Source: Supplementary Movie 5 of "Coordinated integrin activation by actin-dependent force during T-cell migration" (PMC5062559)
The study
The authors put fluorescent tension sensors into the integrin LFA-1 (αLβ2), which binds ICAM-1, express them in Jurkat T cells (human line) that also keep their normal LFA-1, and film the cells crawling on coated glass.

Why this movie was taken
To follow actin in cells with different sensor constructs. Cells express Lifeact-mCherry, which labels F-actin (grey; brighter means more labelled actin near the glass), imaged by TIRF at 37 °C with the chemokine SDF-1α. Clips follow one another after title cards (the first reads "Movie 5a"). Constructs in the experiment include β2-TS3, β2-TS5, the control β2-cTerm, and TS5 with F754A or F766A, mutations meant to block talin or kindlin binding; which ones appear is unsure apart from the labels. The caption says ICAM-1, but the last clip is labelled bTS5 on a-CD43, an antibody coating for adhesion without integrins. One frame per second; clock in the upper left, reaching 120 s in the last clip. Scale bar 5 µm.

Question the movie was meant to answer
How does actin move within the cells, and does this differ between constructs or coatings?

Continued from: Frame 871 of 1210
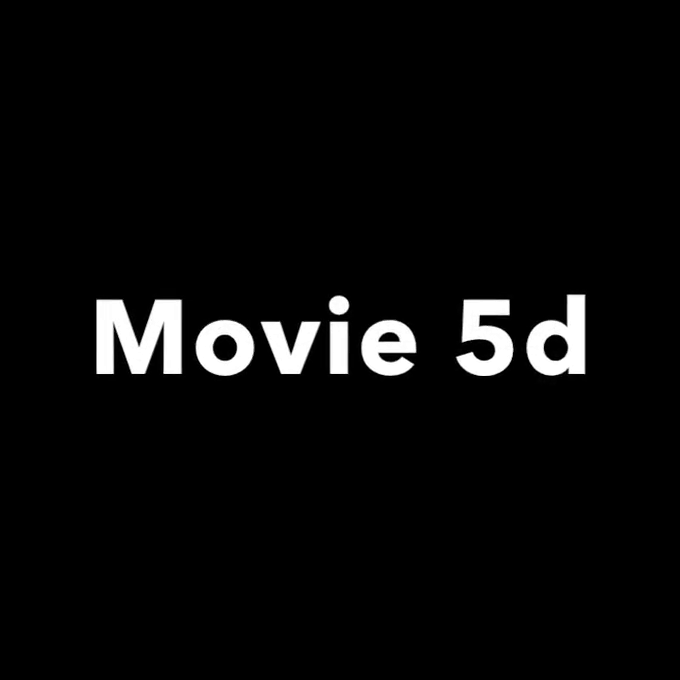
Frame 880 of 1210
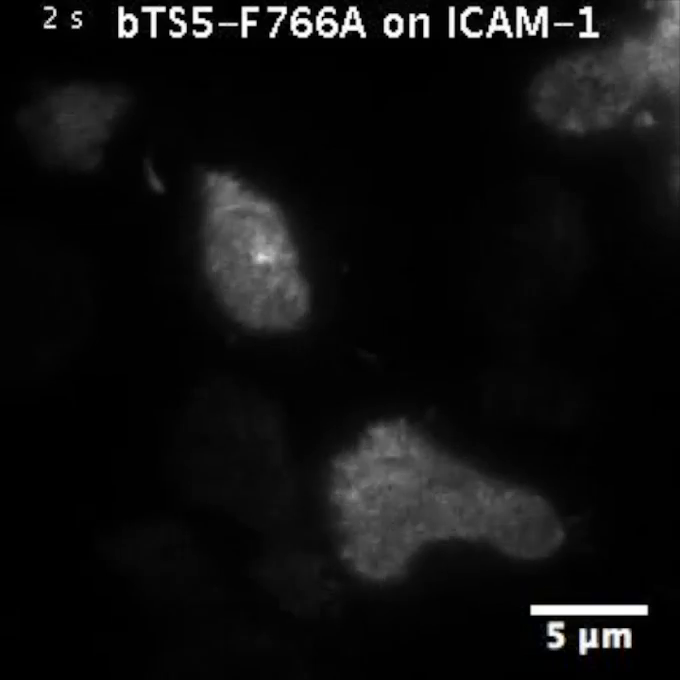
Several T cells in the bTS5-F766A clip are attached to ICAM-1, and at least two have broad F-actin contacts, so expressing a sensor altered at the kindlin site does not prevent spreading. Kindlin normally helps activate LFA-1, but endogenous LFA-1 can still recruit it and probably supplies much of this adhesion.

One cell is about 10 µm long and looks polarised: a broad, irregular end carries the brighter meshwork and narrows to a rounded lobe with faint spikes. The broad end is probably the lamellipodium and the lobe a tail with retraction fibres, but a new protrusion bearing filopodia would also fit. Its neighbour has a compact contact about 8 µm long, with an off-centre actin focus like those in the wt cell. Much dimmer cells nearby probably have less Lifeact or sit farther from the glass.

At 2 s, neither travel nor retrograde flow can be read; whether the focus persists and moves against the glass will matter.

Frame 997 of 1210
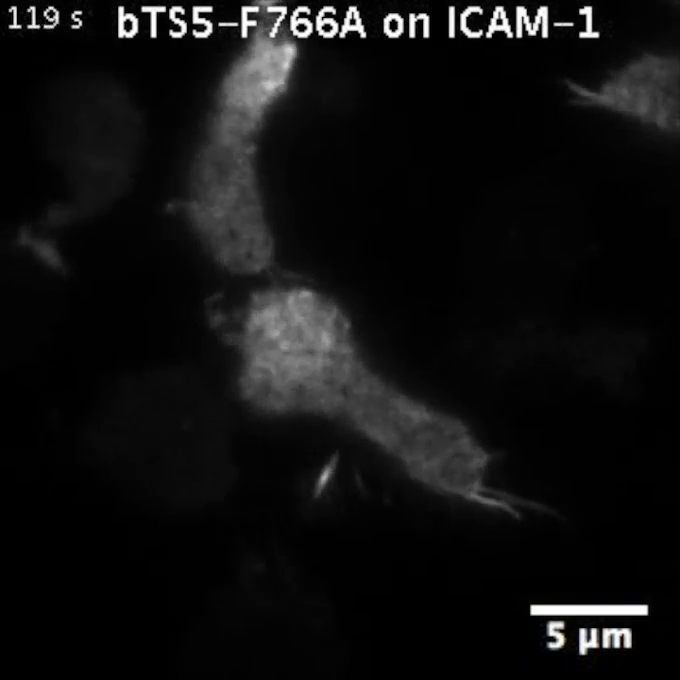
The larger bTS5-F766A T cell at first lets its actin slip, then gains ground as the slip falls. Its broad end was indeed its front: for the first minute the meshwork there streams rearward at about 60–80 nm/s, although the cell sits on ICAM-1. By 77 s this drops to about 30 nm/s, and the winning lobe makes its fastest advance, about 4 µm between 65 and 98 s, before stalling close to its neighbour's rear. That fits a clutch engaging, although weaker contraction would also slow the flow. The second lobe flares outward at 29 s, retracts by 47 s and is finally lost, leaving a small contact that thins to a streak.

The narrow lobe is the tail: it stays put for about a minute, then retracts 3–4 µm, its meshwork pulled forward at about 50 nm/s and retraction fibres trailing.

The compact cell shows little slip in the same clip, about 10 nm/s until roughly 60 s. A large actin burst fills its upper half at about 29–38 s and fades by 47 s without moving it. An actin-rich patch then appears ahead of it at 62–80 s and joins the body by 98 s, again fitting touchdown ahead of arched membrane. With two cells so different, fast flow cannot be pinned on the kindlin-site mutation; endogenous LFA-1 is present in both.

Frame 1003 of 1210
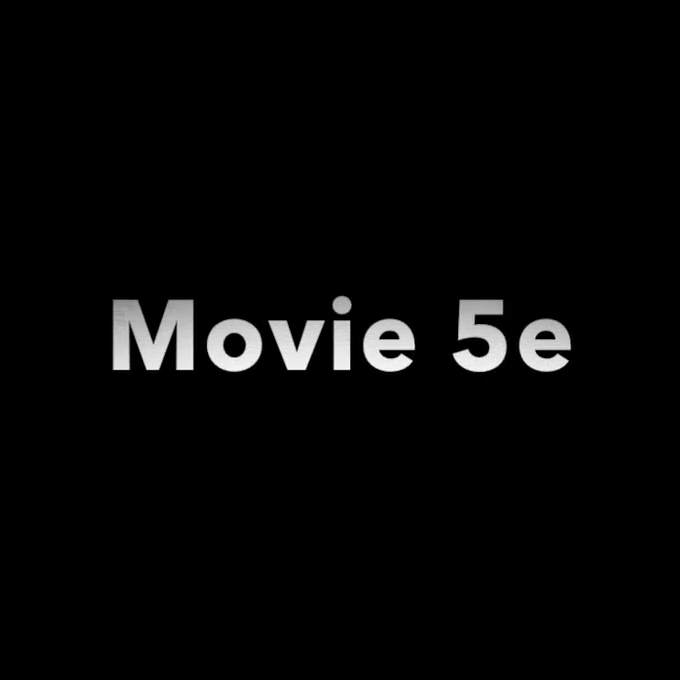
The two bTS5-F766A T cells were still attached and polarised on ICAM-1 at 119 s, so they leave view because the clip ends, not because adhesion failed. The "Movie 5e" title shows no cell and adds nothing about actin.

On ICAM-1, cells from all four clips have now crawled with a fine F-actin meshwork, so neither β2 mutation visibly stops movement while endogenous LFA-1 is present. In the wt, bTS5 and F754A cells the network at the front stayed nearly fixed to the glass. One F766A cell let it slip for a minute, while its neighbour did not, so slip on ICAM-1 varies from cell to cell.

The next clip is probably the anti-CD43 one. There the antibody should hold the cell close to the glass while leaving both sensor and endogenous LFA-1 without immobilised ICAM-1. A front that keeps polymerising but gains little ground, with F-actin features moving inward, would fit a network lacking integrin grip. Inward flow alone would not prove this, because antibody-bound CD43 might also alter signalling, polymerisation or contraction.

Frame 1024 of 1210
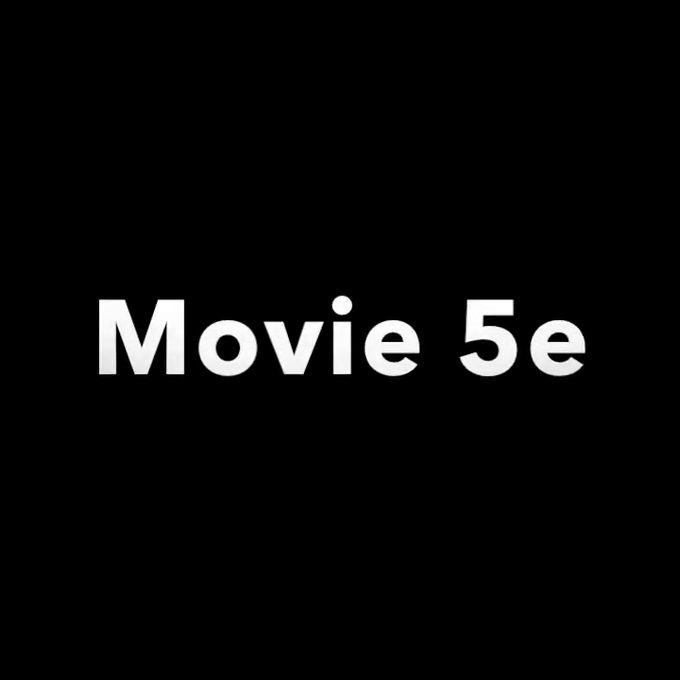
No T cell is in view yet: the "Movie 5e" title still fills the movie, so this interval says nothing about actin flow, polarity or adhesion. The footage left has room for little more than one two-minute clip, so this is very probably the bTS5 cell on anti-CD43.

Cell shape will be a useful first clue there. A cell held by antibody, without ICAM-1 to engage LFA-1, might spread as a rounder footprint with actin assembling around much of its margin, and the network could then move inward from several sides rather than from a single front. If it instead polarises and advances as the cells on ICAM-1 did, CD43 linkage or friction with the glass may give the actin enough grip without integrin.

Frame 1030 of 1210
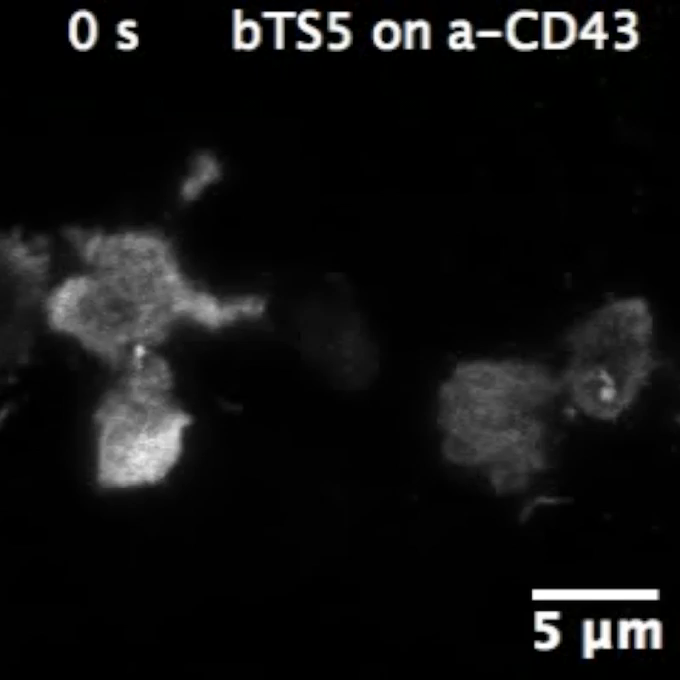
Several bTS5 T cells are held on anti-CD43 with F-actin close to the glass, so adhesion and a fine actin meshwork do not need immobilised ICAM-1. Antibody-bound CD43 probably supplies the attachment. Most main contacts are only about 4–6 µm across, against 8–18 µm for the main footprints in the opening views on ICAM-1, which would fit less spreading without integrin grip, although cell choice could also explain it.

These cells are not simply round with actin around the whole margin, as I had suggested they might be. One contact concentrates F-actin at its broad end and narrows toward a neighbouring contact, while that neighbour has a bright lobe on one side and an arm about 3.5 µm long on the other. Polarity therefore probably persists, perhaps driven by SDF-1α, though touching cells could be mistaken for one.

Another cell contains a hooked actin focus near one end. At 0 s neither travel nor flow can be read; the bright broad end and this focus are the best places to look for actin sliding against the glass.

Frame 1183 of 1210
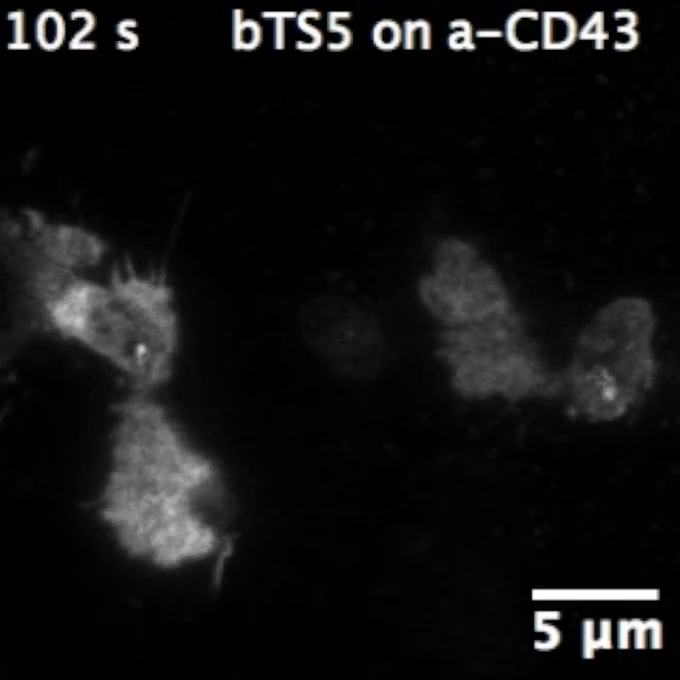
On anti-CD43 the actin of the spreading bTS5 T cells streams inward across the glass, while their fronts still extend. In the cell with the dense broad end, meshwork flows from that end toward the narrow one at about 35–50 nm/s, several times faster than in the wt and bTS5 cells on ICAM-1. Its edge gains about 2 µm in 16 s and 4 µm by 52 s, then slips back about 1 µm, so perhaps a third of the new actin was lost as slip during extension. A network without integrin grip would behave this way; Jurkat cells on anti-CD43 were measured at 71 nm/s in other work, against 17 nm/s on ICAM-1 (PMC5725580).

A third cell travels despite the slip. Its body meshwork flows at about 30–60 nm/s, and speckled contacts that touch down ahead by 52 s slide back at roughly 100–130 nm/s as they merge. The front gains about 5 µm by 60 s, slips back about 1.5 µm by 70 s and recovers, while the rear follows by about 4 µm. CD43 linkage or friction probably supplies this partial grip.

The hooked focus and the focus at the narrow junction stay fixed. Flow runs toward the latter from both sides, more slowly from the neighbour that withdrew its arm by 16 s, and the hooked-focus contact hardly flows. These may be anchored centres of single cells with separate fronts, rather than junctions between touching cells.

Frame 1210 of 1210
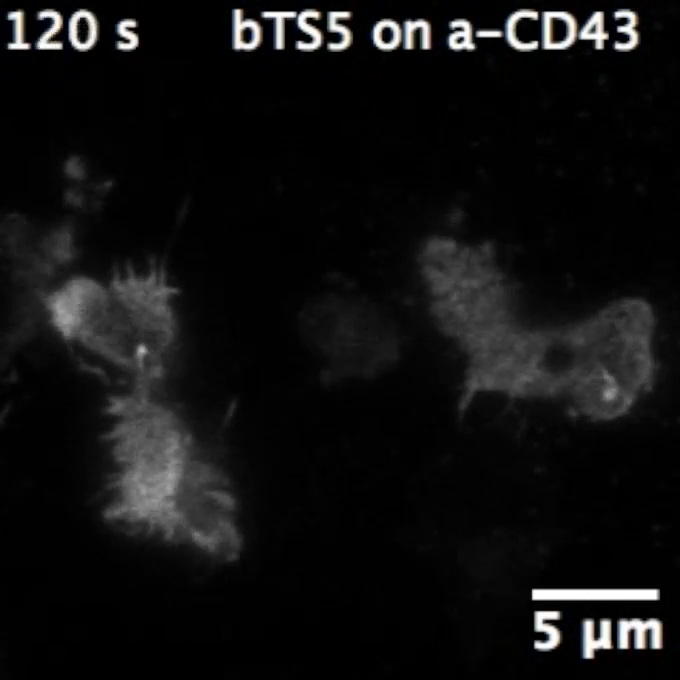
On anti-CD43, inward flow continues to the end: in the cell that had slipped back, the dense F-actin still streams toward the narrow end at about 40–60 nm/s and its outer edge now withdraws by about 1 µm. The flanks narrow too, leaving a fringe of spikes that are probably retraction fibres. Protrusion there no longer keeps up with the flow, so the slip that was hidden while the edge grew now appears as retraction. A dimmer sheet, faint in the notch beside it at first, spreads from about 108 s and extends about 1 µm farther by 120 s, when actin-rich ribs mark its edge. The cell thus starts a new front beside the failing one.

Elsewhere, a thin bridge broadens by 114 s into meshwork around a dark gap, joining the hooked-focus contact to its neighbour, as one cell with two contacts would, although touching cells remain possible. The hooked contact again shows almost no flow, at most about 6 nm/s, while its neighbour's far end still flows inward at about 60–85 nm/s.

Both fixed foci still have not moved. Without immobilised ICAM-1, extension goes on, but over actin that slides instead of staying gripped.

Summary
Jurkat T cells crawl by polymerising actin into a sheet-like front, which spreads over the coating before the rear contracts and releases. LFA-1 bound to ICAM-1 can couple this actin to the glass, and how firmly the network is held differs strikingly between clips. The wt cell's front advanced about 8 µm by 53 s, then stalled after 69 s, while its meshwork stayed almost fixed to the glass. The bTS5 cell's front advanced almost 8 µm in 68 s over an equally still network; the cell lost much of its contact by 102 s, then rebuilt adhesion around a sideways front and crawled on to 180 s. The F754A cell turned roughly at right angles, then crawled obliquely until 298 s. The larger F766A cell let its actin slip for a minute before advancing; its neighbour hardly slipped. Endogenous LFA-1 probably helped all the sensor-expressing cells. On anti-CD43, bTS5 cells still extended, but over actin streaming inward: one front gained about 5 µm by 60 s before slipping back partly, while another extended 4 µm by 52 s, slipped back, then withdrew beside a new sheet by 120 s.

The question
Yes, the network moves differently, most clearly between coatings. On ICAM-1, meshwork in the wt and bTS5 cells stays within about 10–15 nm/s of stationary while fronts advance at 110–150 nm/s (frames 34–211, 244–514). The F754A front shows no clear slip above about 15 nm/s, although its texture is noisier (frames 547–844). On anti-CD43, bTS5 cells' actin flows inward at about 35–60 nm/s, and over 100 nm/s in one new front (frames 1030–1210). Its fixed hooked focus excludes stage drift. Other work found the same order, 17 nm/s on ICAM-1 and 71 nm/s on anti-CD43 (PMC5725580). This fits LFA-1 on ICAM-1 gripping the network, though anti-CD43 could also change polymerisation or contraction. Constructs cannot be ranked: one F766A cell slipped at 60–80 nm/s, its neighbour at about 10 nm/s (frames 880–997), with few cells and endogenous LFA-1 throughout.

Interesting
1. The larger F766A cell's slip fell from 60–80 to about 30 nm/s around 70 s, as its front made its fastest advance (frame 997). A molecular clutch may have engaged. The slowing is clear, its cause a guess from one cell. Imaging sensor tension and actin flow together, in cells lacking endogenous β2, would test it.

2. Two actin foci on anti-CD43 stay fixed (frames 1183, 1210); flow reaches one from two sides, and the other sits in a contact that hardly flows. They may be anchored centres of cells with two fronts, or contacts between touching cells. Stability and flow direction are clear, identity is not. A membrane dye, a centrosome marker and ezrin imaging would tell.

3. Actin-rich fronts often appear as separate contacts before joining the body (frames 187, 397, 514, 997, 1183). T cells may step forward by touching down ahead of arched membrane. I am fairly confident of the pattern, less so of the arching, since sparse actin would also look dark. A membrane dye with TIRF plus interference reflection or lattice light-sheet imaging would tell.

